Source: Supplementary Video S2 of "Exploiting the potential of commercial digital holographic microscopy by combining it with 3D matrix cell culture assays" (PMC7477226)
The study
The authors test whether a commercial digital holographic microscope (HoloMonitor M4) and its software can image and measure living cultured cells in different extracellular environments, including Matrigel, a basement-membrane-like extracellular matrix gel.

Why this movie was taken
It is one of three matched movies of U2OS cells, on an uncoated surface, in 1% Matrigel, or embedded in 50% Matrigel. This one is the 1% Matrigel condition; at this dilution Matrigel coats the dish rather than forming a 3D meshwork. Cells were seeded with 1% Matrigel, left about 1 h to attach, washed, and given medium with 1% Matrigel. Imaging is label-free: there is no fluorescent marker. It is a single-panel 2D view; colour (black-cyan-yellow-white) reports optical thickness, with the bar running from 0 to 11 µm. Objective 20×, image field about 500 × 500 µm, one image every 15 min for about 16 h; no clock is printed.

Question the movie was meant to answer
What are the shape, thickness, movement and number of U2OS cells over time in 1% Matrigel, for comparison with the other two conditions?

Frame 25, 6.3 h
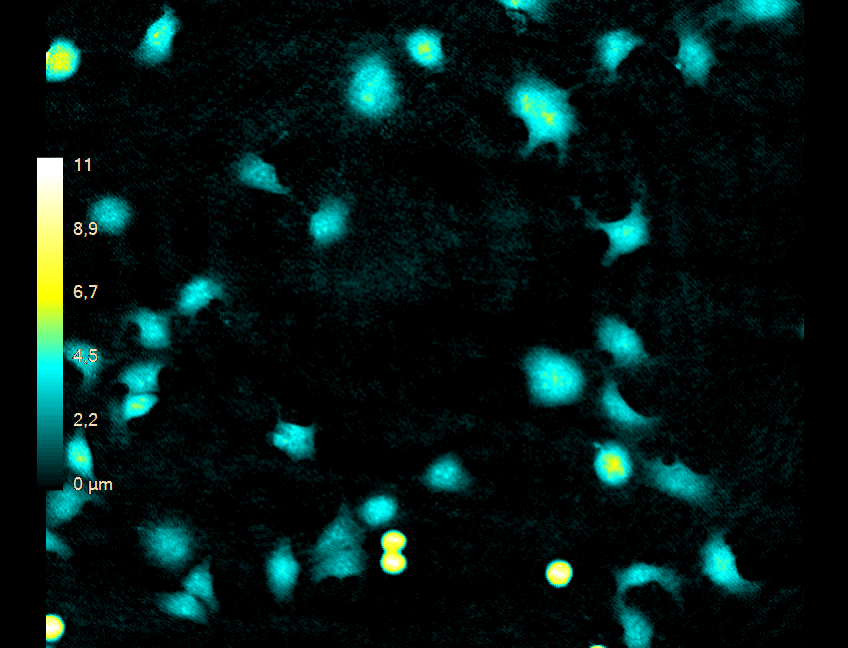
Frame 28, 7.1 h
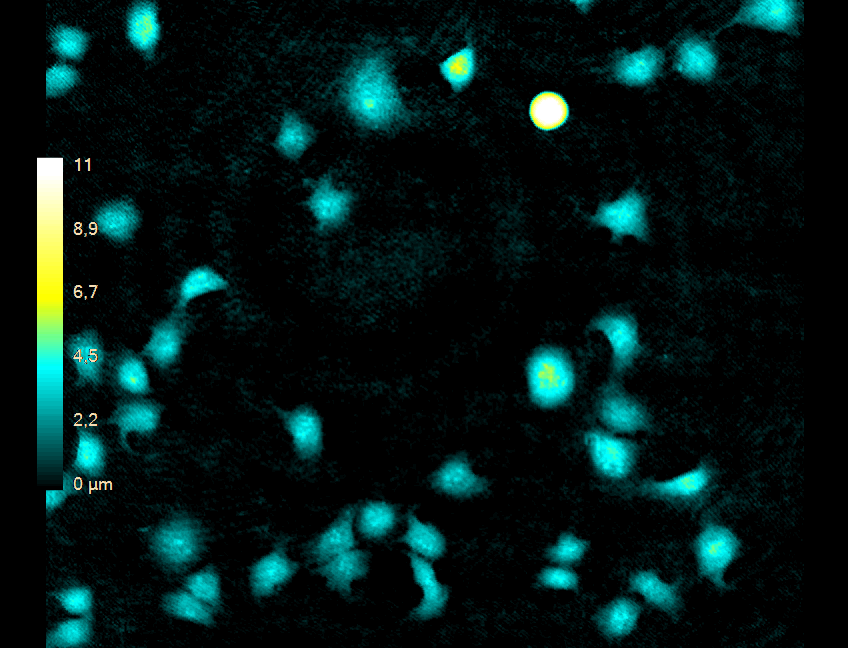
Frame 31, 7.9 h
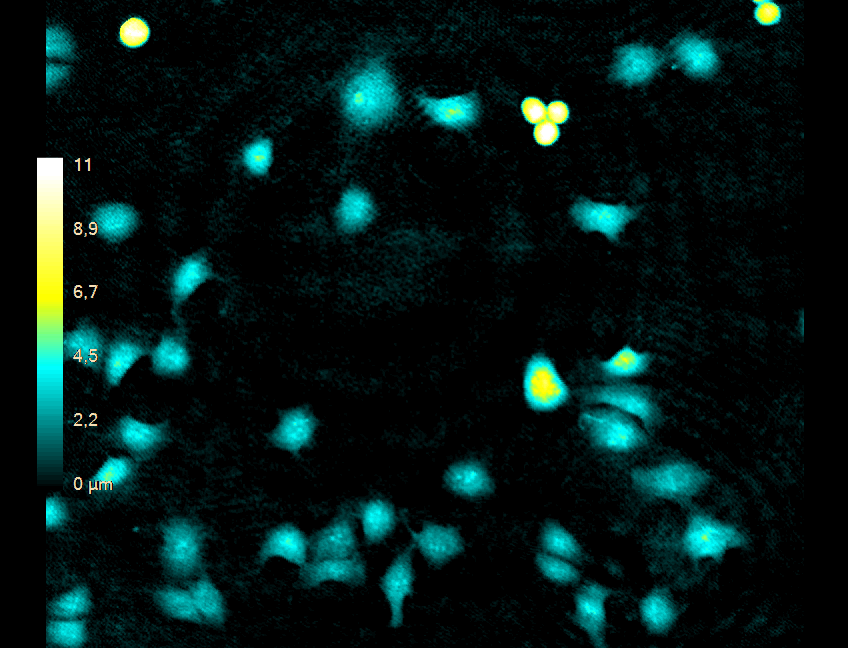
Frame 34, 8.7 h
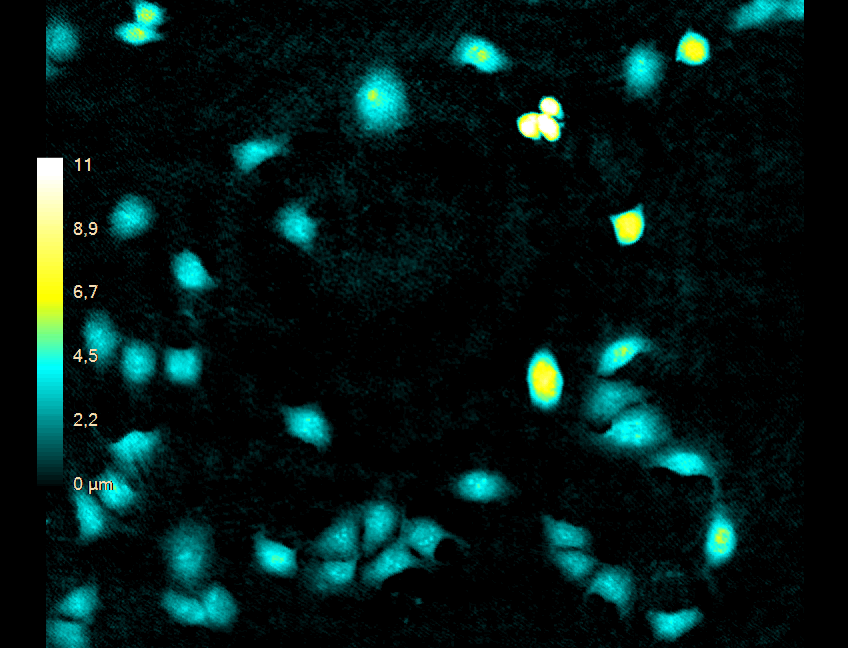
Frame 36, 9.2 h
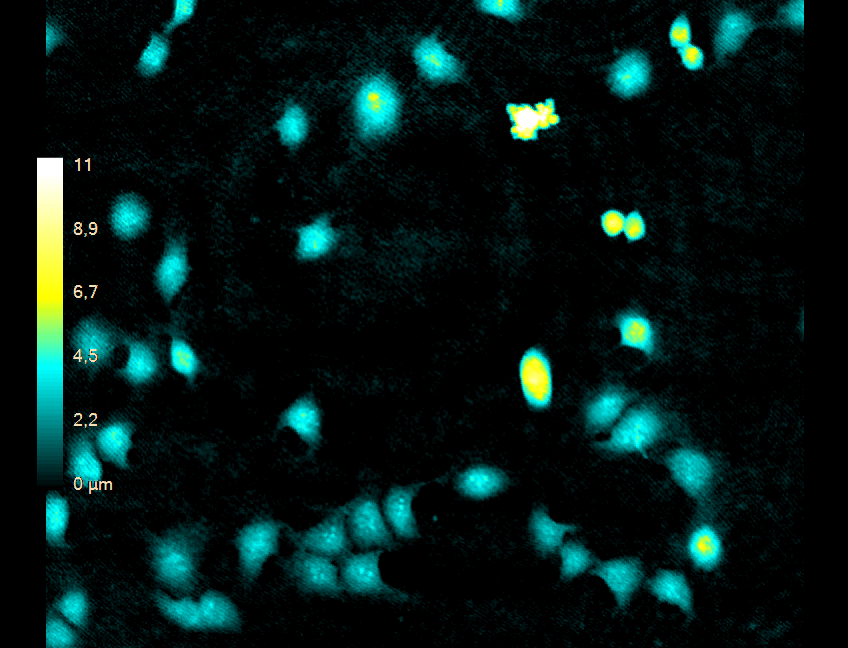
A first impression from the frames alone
A flat cell contracts into a fixed barrel shape and holds it for about 8 h. Seen: the cell is broad and about 4 µm thick until 6.3 h, narrows over roughly 1.5 h, then stays a smooth upright oval at about 8-10 µm to the end. It does not bleb, divide, crawl or become a sphere, and it keeps its long axis even when a crawling neighbour touches it at 12.6-12.9 h. Known: mitotic rounding here is usually abrupt and spherical, and apoptosis usually blebs. Inference: this may be a stable partial detachment held along one axis, a stalled entry into mitosis, or a quiet death that fixes the shape. None of these is separated by the frames.

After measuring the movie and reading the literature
One large cell stays half-rounded for hours
One large cancer cell (1 cell in 1 movie) pulled in its thin edges over about three hours and then stayed a thick oval for at least 6.5 hours, to the end of the recording, without being seen to divide, bleb or lose optical volume; why it did so cannot be told from the movie.

What cannot be tested comes first. The movie has no membrane dye, no DNA or cell-cycle marker, no adhesion marker and no later frames. Whether this cell is alive, paused before division, or merely contracted is therefore an inference, and the case is one cell in one movie.

The shape change itself is clear. A large, isolated U2OS cell loses its thin margin from about frame 26 and by frame 36 is a smooth oval, which it remains to the last frame. Its aspect ratio goes from 1.18 to 1.88 and its thickness from 4.4 to about 8 µm. The contraction takes 2.5-3 h and the oval lasts at least 6.5 h. It is not quite fixed: it slowly becomes thicker and a little rounder. It has no saturated pixels, and round cells in the same movie measure as circles, so this is not a display fault.

The count that matters went against a mitotic reading. Of 18 sphere episodes in this movie with a usable look-back, none was preceded by a thick stage longer than one frame. Ordinary rounding here is abrupt. On the other side, two selected cells in other movies were compact for hours and then split: an S3 cell after about 11 h and an S4 cell after a shorter, less elongated stage beside neighbours. They show that a long compact stage can precede division, but they were chosen by resemblance and are not a rate. The exact case was found in 0 of 3 other movies.

The cell is second or third largest of 24-30 objects in five of five sampled frames. The two other large cells had abnormal fates: one three-way split that became debris, one sphere lasting at least 3.4 h. Three cells cannot establish a link.

Death is possible. Displayed volume rises about 10%, unlike the mass loss reported for dying cells, but compaction could add to that rise. A texture test first seemed to show a quiet interior; with the fixed dome removed it did not discriminate, so I withdraw it.

The source paper pictures this cell in Fig. 1a and 1b without comment; Fig. 2 and Fig. S2 plot only motility. The nearest opened papers are prolonged prophase under PLK1 inhibition and enzyme-triggered interphase rounding. Both are induced and shorter in the partly rounded stage.

My reading: contracted living interphase cell about 40%, slow pre-mitotic rounding about 30%, quiet death about 20%. A real but ordinary single-cell curiosity without an outcome.

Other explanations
(1) Slow or stalled pre-mitotic rounding: about 30%, lowered from 40%. For: S4 and S3 cells (2 selected) were compact for hours and then split; target slowly rounds and thickens. Against: 0 of 18 sphere episodes in this movie had a long thick lead-in; the S4 cell is less elongated, shorter-lived and touches neighbours; the S3 cell has spikes. 
(2) Quiet death or shape fixation: about 20%. For: nearly immobile, never crawls, no outcome. Against: displayed volume rises, whereas published phase imaging links death to falling dry mass with blebbing or swelling and rupture (PMC6994697). Further compaction above the display floor could fake some of the rise. 
(3) True mitotic arrest: about 7%. Against: never spherical, unsaturated. 
(4) Display or phase-unwrapping artefact: <3%; unwrapping faults exist (another cell, frame 40) but are jagged and brief.

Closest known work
Nearest opened: PMC11962124 (passages): PLK1-inhibited HeLa cells stay for hours in a prophase-like state and partly round 1-2 h before nuclear envelope breakdown, sometimes re-attaching. Same: slow partial rounding without an immediate sphere. Differs: drug, other cell line, nuclear and actin markers, shorter partial rounding. 
PMC10165398 (opened by passages): HeLa interphase cells round after partial adhesion loss by Accutase, or after raised contractility, by a route resembling mitosis. Same: interphase contraction is possible. Differs: enzyme- or drug-triggered, about 15 min, ending spherical with falling aspect ratio; our cell took hours and became more elongated. 
PMC6994697 (opened by passages): phase-imaging signatures of apoptosis and lytic death; differs, ours shows no bleb, rupture or volume loss. 
PMC3763371 (abstract only): normal mitotic rounding. 
What is left as new: only the undrugged single case of an elongated half-rounded state lasting at least 6.5 h.

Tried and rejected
Texture persistence: raw correlation looked high (0.53 at 16 frames versus -0.09 for the interphase giant), but with the mean dome removed it is 0.18 at one frame and 0.03 at four (debris 0.65 and -0.03; interphase 0.30 and -0.13). The earlier persistence was largely fixed shape; the test does not separate live from dead and is withdrawn. 
Mass conservation through contraction: untestable, because thin margins fall below the display floor and spheres clip at 11 µm. 
Slow pre-mitotic lead-in as a general feature of this movie: not found, 0 of 18. 
Edge spikes on the target: 14-40 px, too weak. 
Cell 2 tracking in a check jumped to another object; redone at fixed position in a check. 
Volume comparison with S4: not made, since its colour scale is 0-22 µm. 
S1's last frame is out of order (nearest match frame 25).

